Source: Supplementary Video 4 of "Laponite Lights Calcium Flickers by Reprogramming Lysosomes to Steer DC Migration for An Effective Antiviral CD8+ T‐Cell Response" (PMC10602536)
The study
The authors treat mouse dendritic cells (DCs) in culture with laponite (Lap), a synthetic silicate clay made of disc-like nanosheets, and test how it affects the cells as a possible adjuvant for DC vaccines.

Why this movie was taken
It is one of a set of live calcium recordings comparing buffer alone (HBSS), Lap, and Lap after inhibitor pretreatment. Here DCs were pretreated with thapsigargin (TG, 1 µM), which blocks the calcium pump of the endoplasmic reticulum, and then given Lap. Green is Fluo-4AM, a cytosolic calcium indicator that is brighter when calcium rises. Single panel, calcium-free medium; the 10th minute after Lap addition was chosen for calcium detection. Frames were taken every 320 ms; the file has 451 frames. No clock or scale is visible in the first and last frames.

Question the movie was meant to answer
How does cytosolic calcium behave over time in DCs given Lap after thapsigargin pretreatment?

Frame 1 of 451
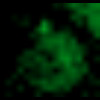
A mouse dendritic cell (DC) occupies most of the field, with part of a second DC across a dark gap. A resting DC keeps cytosolic calcium near 100 nM, while SERCA pumps load the endoplasmic reticulum (ER) with far more. Mouse DCs carry both IP3 and ryanodine receptors (PMC1513334); when these open, the store empties into the cytosol in pulses or waves, and SERCA refills it, which allows repeated release. Thapsigargin blocks SERCA, so the ER drains through its own leak and cannot reload. With no calcium in the medium, entry across the plasma membrane is also removed. The experiment therefore asks whether laponite, added about ten minutes earlier, can still drive calcium signals without a working ER store; spikes that persist would mean either that the block is incomplete or that another source, such as lysosomes or mitochondria, contributes.

At this moment Fluo-4 reports modest, uneven signal: stronger in the cytoplasm facing the neighbour and in a small projection beside the gap, weaker in a broad region of the opposite half. The small dark pockets there could be dye-excluding vacuoles or only weak-signal noise, which one frame cannot separate. The neighbour is similarly bright. Because Fluo-4 brightness also follows dye loading, dye trapped in organelles and cell thickness, these differences cannot yet be read as calcium gradients. One frame sets a baseline; only change over the roughly 144 seconds recorded can reveal signalling.

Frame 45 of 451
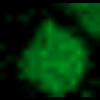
The main DC now raises calcium through most of its cytosol, so thapsigargin has not silenced it. For about the first 13 seconds, its Fluo-4 signal only flickers around baseline. It then climbs steeply, standing about 60% above rest by 14.1 seconds, most strikingly in the previously dim half. The neighbour shows no comparable rise, which argues against a change in illumination and suggests a signal within this one cell, although a local focus shift is not excluded.

A thapsigargin-induced ER leak is known to unfold slowly, over about two minutes in human neutrophils (PMC6262620), so a rise within about a second better fits channels opening and calcium spreading through the cytosol. The source is unknown: probably residual ER calcium, or an acidic store such as lysosomes. The two halves of the cell brighten together within the 320 ms sampling, so no site of origin is resolved, and only later frames will show whether the rise is brief.

The dark pockets do not keep their places from one frame to the next, so they are weak-signal noise, not vacuoles.

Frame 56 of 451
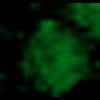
The DC's calcium rise proves to be a brief, self-ending pulse. Its Fluo-4 signal peaks at 14.4 seconds at about twice its resting level, stays high until about 15.5, then falls to half by 16.5 seconds and near its starting level by 17.6. The neighbour shows no matching pulse, and the cell keeps much the same outline, so a focus shift is unlikely.

The half that is dim at rest rises to about 2.7 times its resting signal, against about 1.7 times in the half facing the neighbour, and gains more in absolute terms too. A half that was merely thinner or poorer in dye would gain less, so its dimness does not mean a lack of responsive dye. It may contain the nucleus, which calcium enters freely through nuclear pores, while dye trapped in organelles may lift the resting signal of the other half; this movie has no nuclear marker to test that.

A pulse this short implies that release stopped and calcium was cleared quickly. With SERCA blocked, the work would fall to plasma-membrane calcium pumps, sodium-calcium exchange and perhaps mitochondria; thapsigargin slows such recovery in heart cells (PMC6373492), so some SERCA activity may remain. Calcium exported into calcium-free medium is largely lost, so repeated full-sized pulses would suggest a store that is still sizeable or able to refill.

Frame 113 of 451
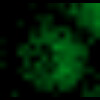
The main DC stays in a quiet phase from about 18 to 36 seconds, with no second cell-wide calcium rise. The half that brightened during the pulse fades a little further until about 20 seconds and stays dim, so the last of the released calcium has probably been cleared. The side facing the neighbour stays brighter, but its brightest patches shift from moment to moment without spreading, which is closer to flicker than to a travelling wave. The neighbour also holds steady.

The small projection beside the gap loses about a quarter of its signal between about 18 and 30 seconds, while the cell body barely changes, so bleaching alone does not explain it. Its calcium may be falling, or it may be thinning or moving out of focus; Fluo-4 alone cannot separate these.

This silence fits a store partly spent by the pulse and unable to refill with SERCA blocked and no external calcium. It equally fits an ordinary pause between pulses, since non-excitable cells often wait tens of seconds before firing again. Eighteen seconds is too short to decide.

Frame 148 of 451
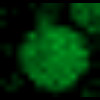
The main DC fires a second cell-wide calcium pulse, so the quiet phase was a pause rather than the end of signalling, and the spent-store reading in my last note loses ground. Fluo-4 stays near baseline until about 46 seconds, then rises across the whole cell body within about a second, again most strikingly in the half that is dim at rest. The projection beside the gap brightens too, so calcium probably reaches it. The neighbour does not brighten, so the signal again belongs to this cell alone.

The two pulses rise 33 seconds apart, a spacing seen in store-driven oscillations of other non-excitable cells, though two events do not establish a rhythm. With no external calcium, a second broad release means some store still holds enough. Thapsigargin may have left part of the ER loaded or some SERCA working, or a store already filled before treatment, such as lysosomes, may contribute. Lysosomes are a weaker candidate for many repeats: in HEK cells thapsigargin leaves their first release intact but blocks their refilling (PMC4909396). The signal is still high, so peak size and recovery cannot be judged yet.

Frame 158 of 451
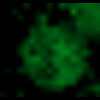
The main DC ends its second calcium pulse by itself, as it did the first. Fluo-4 peaks across the whole cell body at about 47.7 to 48 seconds, again at about twice rest, falls to half by 49.4 seconds, and has lost about four-fifths of the rise by 50.2. The half that is dim at rest dims again, while the neighbour stays steady, so the fall belongs to this cell.

The fall takes about as long as the first, with no slowing. Release channels have probably closed, perhaps through the calcium-dependent inhibition known for IP3 receptors, while plasma-membrane pumps, sodium-calcium exchange or mitochondria clear the cytosol. Full SERCA block would be expected to slow this clearance, so some remaining SERCA activity stays plausible, though the movie cannot test it. Two brief pulses of equal height, peaking about 33 seconds apart, fit repeated regulated release better than a passive ER leak. Whether the store can support a third is still open.

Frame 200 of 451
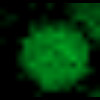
The main DC starts a third cell-wide calcium pulse, so its store still supports broad release. After the second pulse, Fluo-4 returns to the same resting level as before and flickers there until about 60 seconds. It then creeps up slightly for 1 to 2 seconds, and from about 62.6 seconds rises steeply, so that by 63.7 nearly the whole cell body is bright, including the half that is dim at rest. The neighbour does not rise and looks slightly dimmer, so the signal again belongs to this cell.

A slow start followed by a rapid rise fits regenerative release, in which calcium from the first open channels recruits others.

This pulse rises only about 16 seconds after the second, half the earlier 33-second gap, and no smaller pulse occurred within that first gap. The cell's firing is therefore irregular. The shorter wait argues against a progressively exhausted store. Probably release channels recover and are re-triggered by fluctuating IP3 or local calcium, drawing on incompletely blocked ER or another store. The origin within the cell remains unresolved, and the recovery is still to come.

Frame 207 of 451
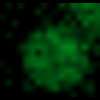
The main DC ends its third calcium pulse by itself, as it did the first two, after again roughly doubling its signal. Fluo-4 stays high across nearly the whole cell body until about 64.6 seconds, is clearly lower by 65.3, and becomes weak and patchy by 65.9. The neighbour stays steady, so dimming of the illumination is unlikely. The cell darkens broadly rather than from one side, which fits calcium clearance throughout the cytosol, although 320 ms sampling could miss a fast receding front.

The shorter wait before this pulse has neither reduced its height nor visibly slowed its fall, though the last stretch to baseline is not yet seen. Peaks now fall near 14, 48 and 64 seconds. Without external calcium, three broad pulses of equal height mean that each one either spends only part of a store or returns some calcium to it. Residual SERCA activity could do the refilling; an acidic store might contribute, although its own refilling may depend on the ER. The movie cannot tell which. Passive ER leak alone explains this repeated rise and fall poorly.

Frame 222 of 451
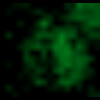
The main DC completes its third recovery. At 65.9 seconds Fluo-4 still sits well above rest in the half away from the neighbour, then falls to about its pre-pulse level by 67 seconds and drifts a little lower until about 70, where it looks dim and broken up. The side facing the neighbour keeps a brighter resting signal, and the neighbour holds steady.

The half away from the neighbour lags the other by only about 0.3 seconds at half-fall, so calcium is cleared almost together through the cell, with no front retreating across it. If that half contains the nucleus, as I guess, a slightly later fall there would fit calcium having to leave through nuclear pores.

A fast fall followed by a small remainder is common when release channels close and pumps then remove calcium coming off buffers, including Fluo-4 itself. Weakened SERCA could lengthen that remainder, but a similar slight fade followed the first pulse, so progressive slowing is not evident. No fourth pulse has begun.

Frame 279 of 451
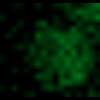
The main DC returns to a quiet phase, with no fourth cell-wide calcium pulse between about 71 and 89 seconds. Its Fluo-4 signal only flickers: patches on the side facing the neighbour shift without spreading, and the far half never fills in as it did in each pulse. Release channels are probably mostly closed while pumps hold cytosolic calcium low.

About 25 seconds have passed since the third peak, longer than the second interval but still shorter than the first, so this silence does not yet show that the store is spent.

Resting signal is now about 5% below its level before the third pulse, in the main DC and in the neighbour that never pulsed. A slow decline shared by both cells probably reflects Fluo-4 bleaching or dye loss more than falling calcium; a DC kept in buffer alone also fades without pulsing. The more broken-up look at 89 seconds itself is momentary noise.

The main DC is also edging toward its neighbour, its far margin moving in while the neighbour stays put, so the dark gap between them is starting to fill. This could be crawling or loose attachment; nothing here separates them.

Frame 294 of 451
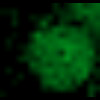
The main DC starts a fourth cell-wide calcium pulse, so the long quiet phase was again a pause and its store still supports broad release. Fluo-4 only flickers until about 92 seconds, and the far half is still incompletely filled at 92.8. By 93.8 nearly the whole cell body is bright, with that half filled to its margin. The neighbour shows no matching rise, so the signal again belongs to this cell.

The wait is about 30 seconds between onsets, after 33 and 16, so the intervals vary without steadily lengthening. Progressive run-down would be expected to stretch them. Stochastic re-triggering of release channels, probably IP3 receptors, fits better; in several other cell types calcium oscillations are sequences of random spikes set off by chance channel openings (PMC2917103). Some calcium presumably returns to the store between pulses by an unidentified route. Peak and recovery are still to come.

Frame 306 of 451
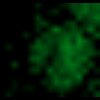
The main DC ends its fourth calcium pulse by itself, at much the same pace as before. Fluo-4 peaks across the whole cell body at about 94.1 to 94.7 seconds, again at about twice rest, falls to half by 96.4 and is patchy, with about a tenth of the rise left, at 97.6. The neighbour only flickers, so the fall again belongs to this cell.

The steep part of the fall lasts about 1.8 seconds, against 1.6 to 1.7 in the first three pulses, a difference too small to read in a noisy signal. The half away from the neighbour again falls slightly later than the other. Clearance therefore shows no real sign of failing SERCA or overloaded plasma-membrane pumps, and the unchanged relative height shows no sign that the store is running down.

Peaks now lie near 14, 48, 64 and 94 seconds. The gaps of about 33, 16 and 30 seconds might hint at a 16-second cycle that sometimes fails to fire, though three intervals cannot separate that from random re-triggering.

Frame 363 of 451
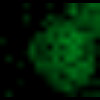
The main DC rests for about 17 seconds after its fourth pulse and is probably now starting a fifth calcium rise. From about 97.6 to 112 seconds, Fluo-4 only flickers and the half away from the neighbour stays patchy. The signal then creeps up slightly, and by 115.8 seconds that half is continuous to its margin, with brighter cytoplasm on the side facing the neighbour. The neighbour does not brighten, which favours a signal within this cell. The rise is still only about a fifth of a full pulse, so it could be an early phase, a smaller release or a brief fluctuation.

If it is a pulse, it begins roughly 22 seconds after the fourth. No pulse occurred near 111 seconds, where a 16-second cycle could have fired, so variable re-triggering of release channels looks likelier than a fixed clock. Thapsigargin still has not clearly ended store release.

The main DC has kept edging toward its neighbour and the dark gap is now largely filled, so the two cells are probably close to touching; even so, no calcium rise has passed from one to the other.

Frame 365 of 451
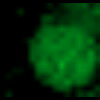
The main DC is now clearly firing a fifth cell-wide calcium pulse, which settles my last note's doubt. The weak signal at 115.8 seconds was an early phase of the rise. Fluo-4 strengthens at 116.2 and by 116.5 nearly the whole cell body is bright, including the half that is dim at rest. The neighbour does not rise and looks slightly dimmer beside the cell, so the signal again belongs to this cell.

This steep phase takes about 0.6 seconds, after a slower build-up of up to 3 seconds. A slow start followed by a rapid, cell-wide rise fits regenerative release, in which calcium from the first open channels, probably IP3 receptors, recruits others. The two halves pass half-height together, within the 320 ms sampling, so release spreads through the cell too fast to show an origin. Many release sites opening almost at once, or a wave crossing in under a third of a second, would look the same.

Thapsigargin still has not ended broad release nearly two minutes into recording. Peak and recovery are still to come.

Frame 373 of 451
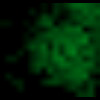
The main DC ends its fifth calcium pulse by itself, and quickly. Fluo-4 stays high across nearly the whole cell body from about 116.5 to 117.8 seconds, again at about twice rest, starts to fall by 118.1, and is weak and patchy by 119.0, with the half that is dim at rest losing most. The neighbour does not dim with it, so the fall belongs to this cell.

The steep part of this drop takes roughly 1.3 seconds, the shortest so far after 1.6 to 1.8 in the earlier pulses, so clearance is not failing. Release channels probably close together while pumps and exchangers remove calcium; the last stretch to rest is still to come.

Peaks now lie near 14, 48, 64, 94 and 117 seconds. The latest gap of about 22 seconds fits neither one nor two 16-second steps, which weakens the skipped-cycle idea and favours variable re-triggering. A passive ER leak after thapsigargin would not readily produce five such pulses, but the store behind them remains unidentified.

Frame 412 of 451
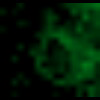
The main DC completes its fifth recovery and stays quiet to 131.5 seconds, with no sixth cell-wide calcium pulse. Release channels are probably mostly closed while pumps and exchangers hold cytosolic calcium low. The half away from the neighbour is dim again by 121 seconds and stays weakly and unevenly filled. On the side facing the neighbour, a bright patch persists but changes shape without spreading, so it is not a travelling wave.

At about 131.5 seconds the interior of the dim half looks nearly empty inside a faint rim of signal. Up to about 131 seconds its average level had not fallen, so this is more likely a moment of weak-signal noise than a new vacuole or a lasting drop in calcium. The resting signal of the whole cell has slipped by about 6% since before the fifth pulse; the neighbour has slipped less, so bleaching is one likely cause but slightly lower resting calcium or a focus change is possible.

The main DC has now moved about a sixth of its diameter toward its neighbour, and the dark gap between them is nearly gone.

Only about 15 seconds have passed since the fifth peak, shorter than every earlier gap, so this silence says nothing yet about store exhaustion.

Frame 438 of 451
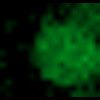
The main DC fires a sixth cell-wide calcium pulse, so the silence after the fifth was another pause and its store can still feed a broad release. Fluo-4 only flickers until about 138 seconds, edges up for about a second, then rises steeply from about 139.2. By 139.8 seconds, the half away from the neighbour is filled to its margin. The neighbour does not rise and looks somewhat dimmer, so the signal again belongs to this cell even though the two now nearly touch.

As in the third and fifth pulses, a slight build-up comes before the steep phase. That fits a few release channels, probably IP3 receptors, opening first and recruiting the rest; the origin is unresolved because both halves rise together. The wait between onsets is about 23.5 seconds, close to the previous one and within the earlier range, so run-down is still not evident.

The interior that looked empty at 131.5 seconds had partly refilled before this rise, so it was a passing dip or noise. Only about 4 seconds remain to show recovery.

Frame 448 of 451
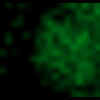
The main DC ends its sixth calcium pulse by itself, so even the last release of the recording is switched off and largely cleared within seconds. Fluo-4 fills the cell body to its margins at about 140.2 to 140.8 seconds, again at about twice rest, stays high at 141.1, falls to half by 142.2, and is weak and patchy by 143.0. The neighbour does not dim with it, so the fall belongs to this cell. The steep part lasts about 1.7 seconds, as in the earlier recoveries, and clearance shows no progressive failure; the final stretch is not seen.

Peaks now lie near 14, 48, 64, 94, 117 and 140.5 seconds. After thapsigargin and laponite, this DC therefore produces irregular, transient calcium pulses of steady relative height, not one sustained rise or silence. Without external calcium, that probably requires ER whose SERCA is incompletely blocked; an acidic store could add to it, but six equal pulses from lysosomes alone are harder to explain if thapsigargin stops them refilling, as in HEK cells (PMC4909396). Because only one cell pulses and this movie has no control, it cannot show whether laponite drives the pulses or how far thapsigargin reduces them.

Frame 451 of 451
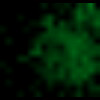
The main DC has cleared almost all of its sixth calcium pulse as the recording ends. Fluo-4 keeps falling after 143.0 seconds and by 143.7 to 144.0 the cell body is within its usual flicker of the level before the pulse. The half away from the neighbour reaches its own resting level at the same time, while the cytoplasm facing the neighbour stays brighter, as it does at rest. Pumps and exchangers have probably removed most of the released calcium, with release channels mostly closed.

The neighbour also looks patchier in the last frame, a drop of the size it shows repeatedly by chance, so that frame alone should not be read as a further fall. One second at this level cannot show whether the store has enough left for a seventh pulse; nothing here shows that thapsigargin has finally emptied it.

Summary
A dendritic cell keeps cytosolic calcium low by pumping it out of the cell and into stores. Opening release channels produces a brief rise, and pumps and exchangers then clear it. Thapsigargin blocks the ER pump, SERCA, and calcium-free medium removes entry, so a fully emptied ER should support little signalling.

The main DC nevertheless fired six cell-wide Fluo-4 pulses, peaking near 14, 48, 64, 94, 117 and 140.5 seconds. Each roughly doubled the resting signal (1.96 to 2.03 times), lasted about 2.3 to 2.7 seconds at half-height and fell steeply in 1.3 to 1.8 seconds, with no trend in relative height or clearance. Both halves of the cell rose together, within one 320 ms sample. The half away from the neighbour, dim at rest, gained most, so it does not simply lack dye; it may contain the nucleus. Between pulses the signal only flickered, and the resting level slipped by about 18%, as it did in the neighbour (about 16%), probably mostly bleaching. The partly visible neighbour showed no matching pulses, even as the main DC edged toward it and the gap between them nearly closed.

Release channels, probably IP3 receptors, seem to open together and then close. Incompletely blocked SERCA might sustain repeated release, with or without an acidic store, but the movie does not identify the source. Recording ended at 144 seconds with the sixth pulse almost fully cleared.

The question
After thapsigargin and laponite, cytosolic calcium in the main DC shows irregular, transient pulses above a noisy baseline, with gaps of about 33, 16, 30, 22 and 24 seconds. It shows neither silence nor one sustained rise. Pulses appear around frames 45–56, 148–158, 200–207, 294–306, 363–373 and 438–448, with quiet phases at 113, 279 and 412.

The pattern in this cell is clear. The companion movies, one main cell each, put it in context. A DC in buffer alone (HBSS) and one given BAPTA-AM with laponite showed no pulses. A DC given laponite alone was already falling from a high signal at the start, then fired seven pulses with gaps of about 12 to 19 seconds, each about three times rest and similarly brief. The thapsigargin cell is therefore intermediate: fewer and smaller pulses of similar duration. That fits laponite driving store release which thapsigargin only partly reduces, but single cells, and display scaling that may differ between movies, cannot establish it; that needs many cells per condition.

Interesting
1. The DC cleared each pulse within seconds, with no progressive slowing. SERCA block may be incomplete, or plasma-membrane pumps, exchangers or mitochondria may suffice. Confidence is high for fast clearance, low for mechanism. An ER-targeted calcium sensor would check whether the store emptied; higher thapsigargin doses, and blockers of exchange or mitochondrial uptake, would test the rest.

2. The DC kept firing pulses of equal relative height without steadily lengthening intervals, despite calcium-free medium. Calcium may be recycled, or each pulse may spend only part of a store. Lysosomes alone are a weaker candidate, since in HEK cells thapsigargin blocks their refilling from the ER (PMC4909396). Confidence is high for the timing and low for the source. IP3-receptor or ryanodine-receptor inhibitors, bafilomycin or NAADP blockade, with longer recordings, would distinguish sources.

3. One DC pulsed while its neighbour stayed quiet. Cells may differ in laponite contact, store content or thapsigargin sensitivity. Confidence is high that these two differed here, but low that this is general, since the neighbour is cropped. Labelled laponite with wide-field imaging, then ionomycin to check dye responsiveness, would test this.

